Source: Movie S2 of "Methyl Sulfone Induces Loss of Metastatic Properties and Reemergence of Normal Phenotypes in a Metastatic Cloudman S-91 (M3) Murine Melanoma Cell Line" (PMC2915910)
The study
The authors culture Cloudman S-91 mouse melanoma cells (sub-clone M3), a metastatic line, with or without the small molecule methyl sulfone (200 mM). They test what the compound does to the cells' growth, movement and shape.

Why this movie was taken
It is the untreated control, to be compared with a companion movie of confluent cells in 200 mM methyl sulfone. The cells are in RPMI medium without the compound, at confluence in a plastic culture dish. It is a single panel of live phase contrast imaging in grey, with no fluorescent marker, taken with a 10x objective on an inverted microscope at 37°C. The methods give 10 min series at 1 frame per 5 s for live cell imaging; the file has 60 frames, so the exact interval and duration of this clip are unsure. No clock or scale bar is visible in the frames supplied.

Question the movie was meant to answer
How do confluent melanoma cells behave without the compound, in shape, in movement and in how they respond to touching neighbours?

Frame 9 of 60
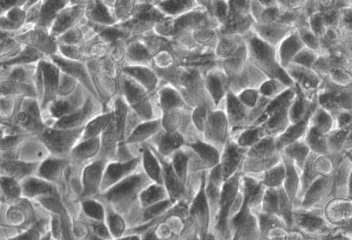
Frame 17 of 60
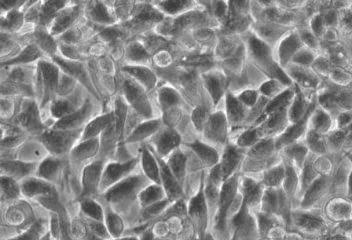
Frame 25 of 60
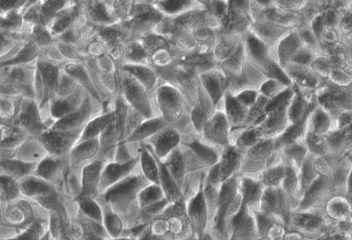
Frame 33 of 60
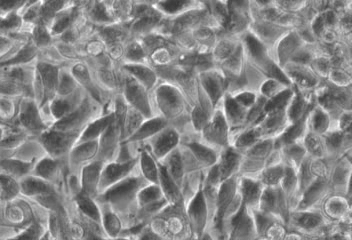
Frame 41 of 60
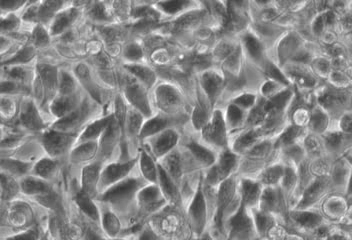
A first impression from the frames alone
A spreading cell appears to slide a flat sheet under the club-shaped cell, which later contracts. Seen: the cell below the angular cell is compact and smooth in frames 1-9, then broad and granular from about frame 17. From about frame 22 it seems continuous with a triangular thin sheet that has a straight lower edge and passes across the club-shaped cell. The club-shaped cell later darkens and blunts (about 43-57), and the sheet's lower edge becomes hard to follow by 58-60. Known: thin lamellae can underlap neighbours when contact inhibition is weak, and a straight free edge often marks a tensioned actin bundle. Inference: this is the best candidate for real underlap, which the notes did not report, and loss of foothold on the plastic may have made the upper cell contract. A half-moon sheet was already present at frame 1, so the sheet could instead belong to the club-shaped cell.

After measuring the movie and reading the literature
Crawling melanoma cell beside a fixed flat sheet
In a crowded dish of untreated melanoma cells, a flat sheet thought to slide under a neighbour was there from the first frame, hardly moved, and looks like the neighbour's own thin edge, so sliding underneath is not shown.

What cannot be tested comes first: unlabelled phase contrast at this resolution cannot show which membrane touches the plastic, and two attempts to assign the sheet by its motion were indecisive. Everything below concerns one trio of cells.

The first reader proposed that a spreading cell slides a thin sheet beneath a club-shaped neighbour, which then loses its footing and contracts. Some of the changes are real, but their order does not fit.

The sheet is not new. It fills the space between the two cells in frame 1, with the same straight lower edge. That edge stays within about 1 px at x=195 and, close to the club-shaped cell, moves in by 2.5 px and out by about 3. No front is seen crossing the neighbour, and the edge is still there at the end.

What does change is the bright boundary between the left cell and the sheet, which fades to nothing by frame 43. This is uncommon: only 6 of 191 boundary points in the movie fade below a quarter, and none of 159 in the treated movie fades even to half, though the two movies may not share a frame interval. Meanwhile the left cell shifts about 5 px away from the sheet. Its graininess is within the range of other cells and follows video coding. The fading may mean flattening, overlap or a shared thin rim; the movie cannot say which.

The club-shaped cell does darken (rank 4 of 90 bodies) and loses its tail. Yet it first narrows as its far side withdraws, then widens from 10 to 15 px as its sheet-side edge advances, 7 px in all. That is not a simple contraction, and the two phases also make it less than textbook crawling.

The published still of the same trio, Figure 1Bii, is sharper. It shows the dark body merging into the sheet, with the ridge between them ending inside a common outline. I therefore favour, at about 60%, that at the start the sheet is the club-shaped cell's own lamella. Against this, sheet and left cell share an outline later, the ridge along the body persists, and the sheet does not follow the body. Underlap present from the start keeps about 20%.

The paper already says that these cells migrate under and over neighbours, citing this movie. Overlapping lamellae and cancer cells crawling beneath others are known. The new claim, undermining followed by contraction, is not supported, and its cause is untested.

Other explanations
(a) The sheet belongs to the left cell and already lay under the club-shaped cell at frame 1: about 20%. For: shared outline from about f30-43, ridge along the body. Against: strong separating boundary in f1-15, and Figure 1Bii shows body and sheet merging.
(b) A third thin cell or remnant, abutted or overlapped by both: about 12%. For: the edge is nearly fixed. Against: no nucleus of its own seen, merges with the body.
(c) As claimed, the left cell spreads, slides the sheet under the club-shaped cell and undermines it: about 4%. Against: 0 advancing fronts seen, sheet present at f1, left cell shifts away, body widens over the sheet.
(d) Coding or focus artefact for the whole: about 4%. It touches granularity and the f42 and f56 steps, but not the gradual boundary loss or the edge motion.

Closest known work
Nearest: PMC2915910 (passages opened), same movie, states migration under and over neighbours. Left as new: only edge positions and brightness for one trio, which do not establish underlap.
PMC2927909 (passages opened): review; reduced contact inhibition in sarcoma and melanoma lines, with the caution that malignant cells may keep it between themselves.
PMC4320108 (passages opened): local lamellipodia overlapping neighbours in confluent endothelium, shown with a membrane label; different cell type.
PMC4058079 (passages opened): cancer cells crawling beneath stromal neighbours, citing earlier work; heterotypic.
PMC5988567 (abstract only): matrix adhesions disassemble at contact in neural crest; nearest to the claimed loss of foothold, no underlap shown in the abstract.

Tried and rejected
Automatic area of the left cell: the threshold merges it with neighbours in many frames. Texture as evidence of spreading: fluctuates with coding, within other cells' range. Optical flow and template matching to assign the sheet: indecisive; the left-cell match is also poor at f20-30 (0.53). Tracking the line below the sheet's corner: jumps between two lines at y=180; at y=176 it drifts x=190 to 185 until f54 and then jumps. My first report said the figure does not show this trio; the enlarged Figure 1Bii shows that it does. Speeds: not attempted, interval and scale uncertain.

